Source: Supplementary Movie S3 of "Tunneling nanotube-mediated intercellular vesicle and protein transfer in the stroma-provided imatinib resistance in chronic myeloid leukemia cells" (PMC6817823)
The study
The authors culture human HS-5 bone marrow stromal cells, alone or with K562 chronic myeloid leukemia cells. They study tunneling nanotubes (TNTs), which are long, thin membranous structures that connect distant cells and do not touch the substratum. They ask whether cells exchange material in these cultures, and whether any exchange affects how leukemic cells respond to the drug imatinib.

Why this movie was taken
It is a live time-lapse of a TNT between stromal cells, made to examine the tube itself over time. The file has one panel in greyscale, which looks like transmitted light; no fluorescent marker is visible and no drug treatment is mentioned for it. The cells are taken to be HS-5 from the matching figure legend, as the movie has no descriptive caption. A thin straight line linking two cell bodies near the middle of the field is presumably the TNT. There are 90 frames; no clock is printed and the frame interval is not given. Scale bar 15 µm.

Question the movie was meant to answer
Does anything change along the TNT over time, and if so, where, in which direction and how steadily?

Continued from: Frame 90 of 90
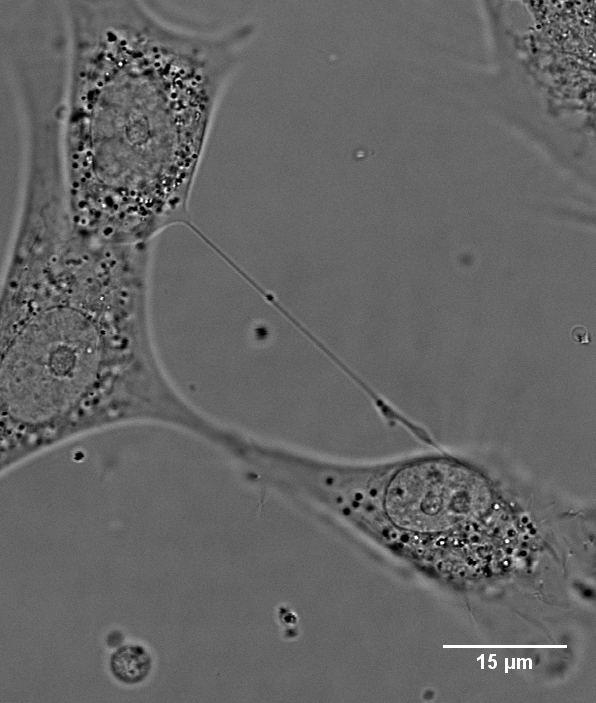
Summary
Two stromal cells, presumably HS-5, stay joined by a taut membrane tube, held at both ends, through all 90 frames. It lengthens from about 30 to 42 µm as its ends draw apart and the upper cell's granule-rich cone (frame 1) thins to a small forked anchor (by about frame 31). Two swellings travel toward the upper cell. The leading one moves from the first frames and reaches the cone at frame 26. The midway one starts near frame 6, later looks like the front of a thicker segment, and flattens into the fork at frames 62-64. Granules at the lower cell's nuclear edge (frame 23) enter the tube's base by frame 31 and swell it, then mostly stall, with a reversal (frames 53-63) and one burst (72-79). A separate bead stays about 23-24 µm from the upper anchor until near frame 60, then closes to about 14 µm by frame 90. Motor transport, membrane flow and local stretching probably all contribute. Nothing identifiable is seen inside the upper cell.

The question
The movie answers this mostly. Change along the tube is clear: swellings, a bead and granules move, mostly from the lower toward the upper cell. Steadiness differs. The leading swelling advances evenly, about 0.5 µm per frame; the midway one about 0.5, slowing to about 0.3. The bead creeps mainly in step with the retreating upper cell, pauses (frames 56-59), then gains about 0.3 µm per frame. The granule bulge loads by frame 31, then moves fitfully. Measured from the upper anchor it makes no net approach after frame 41, remaining about 31-32 µm away; its distance from the lower attachment grows from about 7 to 10 µm as that end recedes. The swellings vanish at the tube's upper root, but the movie does not show their contents entering, an open end, cargo identity or, without a frame interval, speed in time.

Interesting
1. The bead passes along the tube while the granule cluster sticks at its base (frames 41-90), and its steady run begins about when the midway swelling reaches the upper cell. Tube width or tethering may select cargo; the link to the swelling is a guess. In endothelial TNTs most granules seen in brightfield were lipid droplets (PMC4476149). Lysosome, lipid-droplet and mitochondrial dyes, plus tracking with microtubules or actin disrupted, would test it.

2. A thicker segment appears to advance along a thinner strand and merge at its far end (frames 36-64). The tube could be several strands, as electron microscopy shows for TNTs in neuronal cells (PMC6341166), with one extending along another. Confidence is low to moderate, since membrane flow or reeling-in by the upper cell could look similar. Labelling each cell's membrane differently, followed by correlative electron microscopy, would tell.

3. A straight line continues from the tube across the lower cell's nucleus into the far-side process (most convincing around frame 63). The tube may pass over this cell, or its load may reach an internal fibre. The alignment is moderately sure, its meaning uncertain. Confocal z-stacks with membrane, actin and tubulin labels, then laser cutting to watch recoil, would separate these.

